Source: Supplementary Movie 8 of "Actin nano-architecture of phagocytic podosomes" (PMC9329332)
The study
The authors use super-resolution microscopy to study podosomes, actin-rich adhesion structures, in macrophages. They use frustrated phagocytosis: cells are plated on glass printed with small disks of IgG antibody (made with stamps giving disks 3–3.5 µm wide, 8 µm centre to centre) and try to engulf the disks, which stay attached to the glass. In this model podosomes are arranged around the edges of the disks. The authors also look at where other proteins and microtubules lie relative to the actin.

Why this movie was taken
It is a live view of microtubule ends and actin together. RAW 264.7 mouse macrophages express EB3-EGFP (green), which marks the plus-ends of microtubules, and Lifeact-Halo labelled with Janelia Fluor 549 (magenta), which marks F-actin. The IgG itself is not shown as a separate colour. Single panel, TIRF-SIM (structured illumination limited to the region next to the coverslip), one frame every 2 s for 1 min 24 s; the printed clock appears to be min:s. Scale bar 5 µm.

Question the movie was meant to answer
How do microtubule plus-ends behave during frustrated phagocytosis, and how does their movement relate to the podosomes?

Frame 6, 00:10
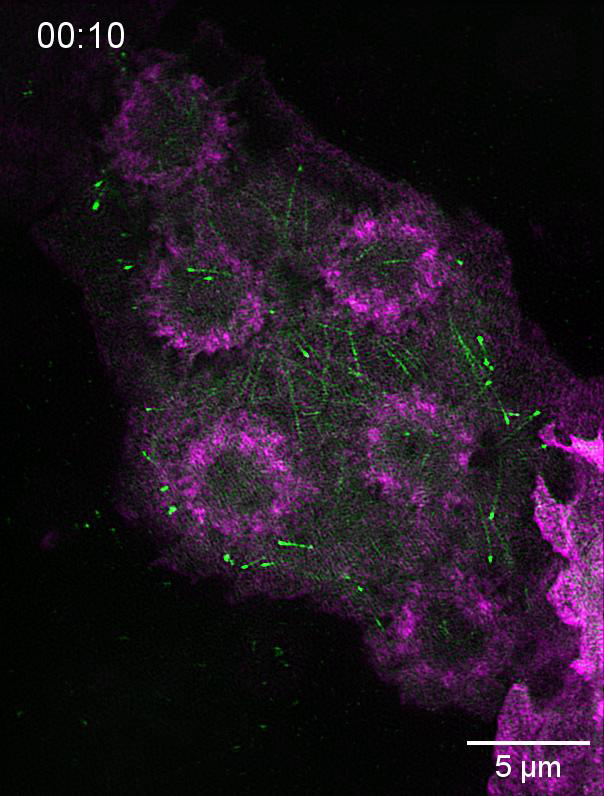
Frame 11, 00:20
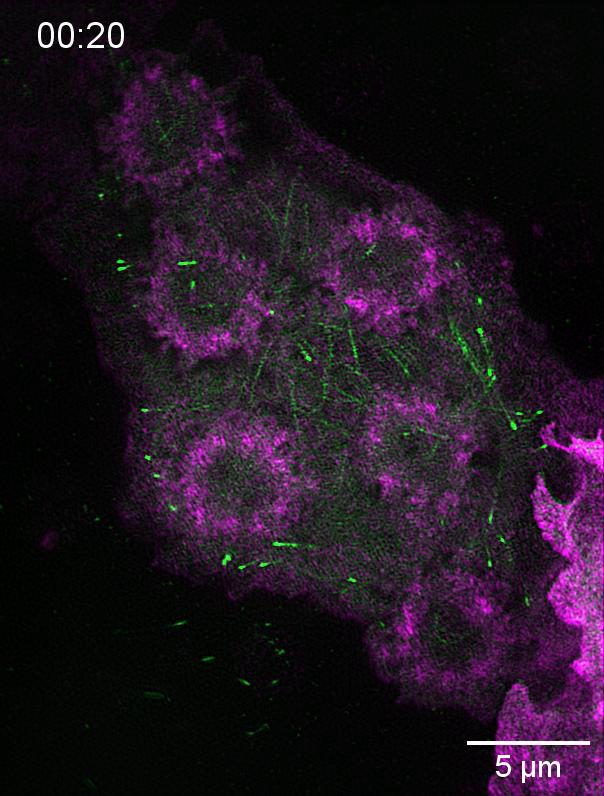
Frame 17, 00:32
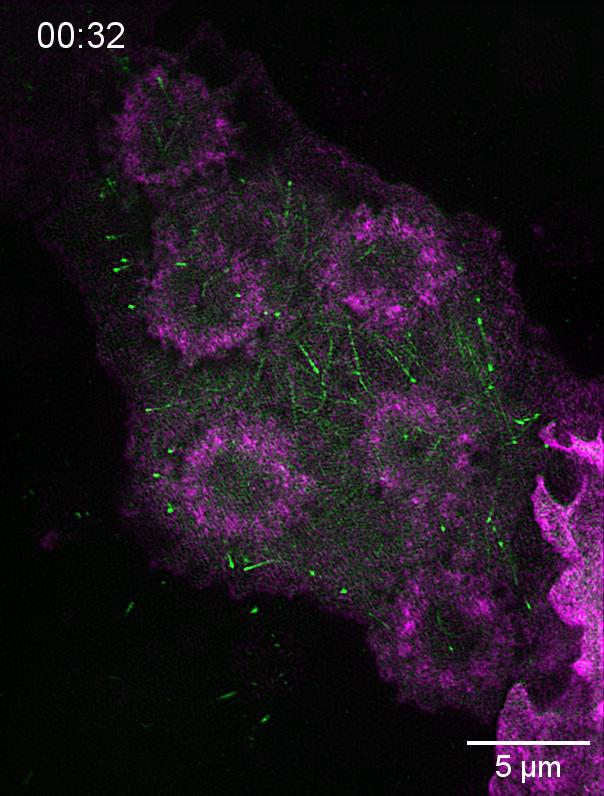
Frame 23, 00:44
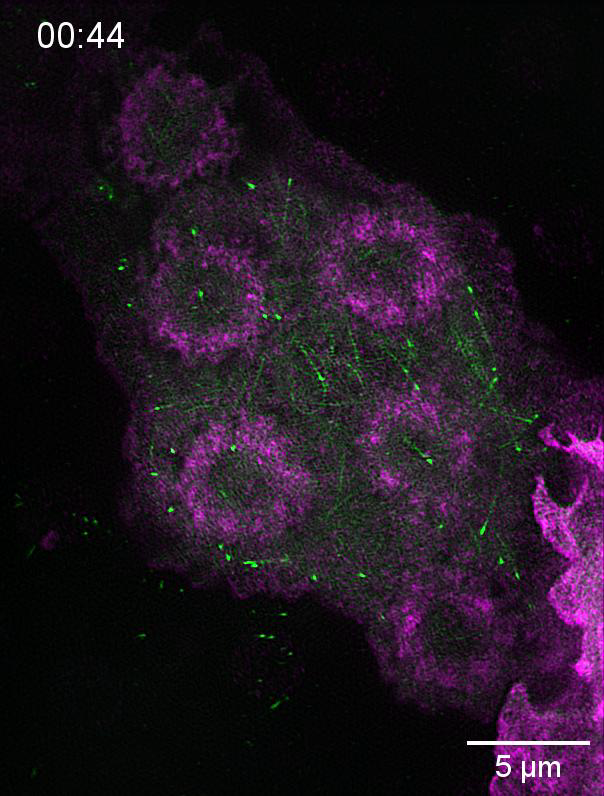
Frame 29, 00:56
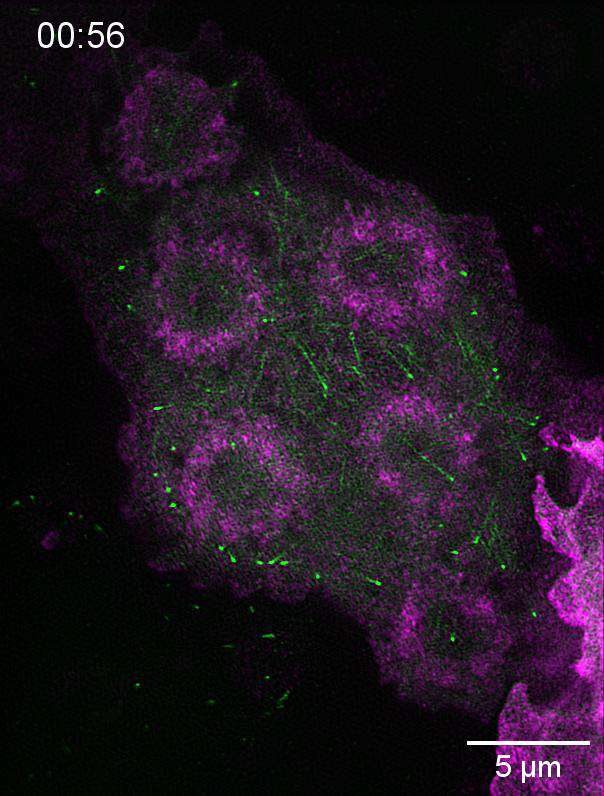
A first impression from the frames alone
Plus-end growth loops clockwise twice within about 1.3 µm, short of the podosomes. Seen: an EB3 tip draws a tight loop at 00:10–00:20 and grows on to the inner edge, then a tip follows a similar clockwise path at 00:34–00:48, both near 0.3 µm/s. Established: microtubules are stiff on micrometre scales, so a radius well below 1 µm needs sustained bending force or attachment to a guide. Inference: possible causes are motors gliding the shaft over the disk membrane, a circular guide such as a membrane edge or septin or actin ring too weak to see, buckling of a confined polymer, or regrowth along a surviving curved polymer. The repeated direction hints at a guide but rests on two loops.

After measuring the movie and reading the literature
Growing microtubule tip circles clockwise inside podosome ring
In one of six podosome rings in this cell, a growing microtubule tip makes two tight clockwise loops about 1.3 µm wide, stalling near the actin edge in between, and a second movie from the same paper shows a tightly looped microtubule in one ring of another cell; what bends them is untested.

What can be claimed is small: two tight clockwise loops of an EB3-marked plus end, in 1 of 6 podosome rings of one cell. What would explain them, shaft sliding or motor force, cannot be tested on these files, and my two substitute tests did not support it: speckle shifts in Movie 7 were inconsistent, and the shifted shaft in Movie 8 was no brighter than random paths (p = 0.11).

The loops themselves are real. The tip is bright, drift is negligible, and the paths fit circles of 0.62 and 0.69 µm radius. Between them the tip runs outward and stalls about 0.3 µm inside the half-height of the actin ring. During loop 1 it lies 0.46–1.16 µm inside that edge in 6 of 7 frames; in the seventh it passes beside a small interior actin patch. So pressing on the podosomes is not needed while loop 1 is being drawn.

Are the two loops one microtubule? Probably. The stalled tip vanishes as the new one appears, while a nearby static spot persists, and the old distal shaft signal is lost in the same interval. That static spot is nearer to the new tip than the stalled tip was, so an identity swap remains possible.

Movie 7, with a shaft marker, shows that this is not an isolated oddity. In one ring a microtubule changes shape, crosses itself and holds a loop of radius 0.47–0.63 µm; a second ring holds bent, short microtubules. Microtubules outside are curled too, less tightly (median 0.90 against 0.59 µm, one ring and one cell).

A circular guide is not ruled out. The loops have different centres and no actin ring lies under loop 1. But Fig. 8 shows a myosin II ring inside podosome circles, peak radius about 1.1 µm, and the stall and part of loop 2 fall there. Myosin is unlabelled in Movie 8. A fixed EB3 spot and the actin patch, where both paths turn, could also be a pin; contact is unproven.

My preferred account, at 0.5, is a confined microtubule that keeps growing while its shaft bends and shifts. The nearest mechanism is pin-and-pull bending in epithelial cells. The authors already report trapped microtubules moving in these rings, and Figs 7–9 contain no microtubule data. New here is only the loop geometry, from two loops. Shared direction in two loops, perhaps of one polymer, says nothing about handedness.

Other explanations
These are not all exclusive.
(1) Unseen circular guide or inner barrier: 0.2. FOR: Fig. 8 shows a myosin II ring inside the podosomes, peak radius about 1.1 µm, roughly 0.5–1.5 µm across sites. Loop 2 reaches 1.01–1.16 µm from the disk centre in frames 18–20 and the tip stalls at 1.16–1.24 µm, within that range. Myosin is not labelled in Movie 8. AGAINST: loop 1 lies at 0.45–0.82 µm, mostly inside that mean; the loops have different centres, about 0.55 µm apart, and the tip leaves the circle between them; no actin ring lies under loop 1.
(2) Local pin: 0.25 as a contributor. FOR: a fixed EB3 spot near (192,309) and a faint lasting actin patch near (192,298) lie where both paths turn upward. AGAINST: contact is unproven.
(3) Two unrelated tips: 0.3. FOR: the static spot is nearer to the new tip than the stalled tip was. AGAINST: the old tip disappears in the same interval and the static spot persists.
(4) Regrowth along a surviving curved polymer: 0.08. AGAINST: the old distal shaft signal is lost as loop 2 begins, and the loops do not share a centre.
(5) Intrinsic handed growth: 0.05; two loops cannot test it.
(6) Noise, drift or SIM artefact: below 0.02.

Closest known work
Nearest: PMC9329332 (the source; opened, discussion and keyword passages). Same: the same trapped, moving microtubules in Movies 7 and 8. Left as new: only the geometry, namely two same-way loops of 0.6–0.7 µm radius in 1 ring, one of them mostly well inside the actin edge.
Nearest mechanism: PMC4790857 (opened, passages): in LLC-PK1 cells bends form by plus-end-directed shaft transport to transient pins, reduced by dynein inhibition; simulated tips rotate near a pin. Differs: oxbow bends without podosome rings or full circles.
PMC12056559 (opened, passages): simulated pinned filaments on motors spiral one way; mainly actin.
PMC9866147 (opened, keyword search only): microtubules in macrophage phagocytosis; nothing on loops found.
PMC8896832 (not opened, abstract only): cortical dynein moves whole microtubules in Drosophila ovary.

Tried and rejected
Results that went against my reading or settled nothing: the shifted shaft in frame 18 is not above random paths (p = 0.11; the null includes comets, so it is conservative). Whole-arc comparison of old and new shaft paths was ambiguous (56.6 and 57.1). The Movie 7 speckle test was inconsistent. The gap test gave a negative value in frame 10 because of the interior actin patch. Automatic linking found only 6 usable tracks and recovered just 191° of loop 2 and 48° of loop 1, so it is no control for loops or speed elsewhere. Movie 7 skeleton lengths mix several microtubules and were not used. An actin guide under loop 1 was not seen, but the myosin II ring is a candidate I had not considered in the first draft.

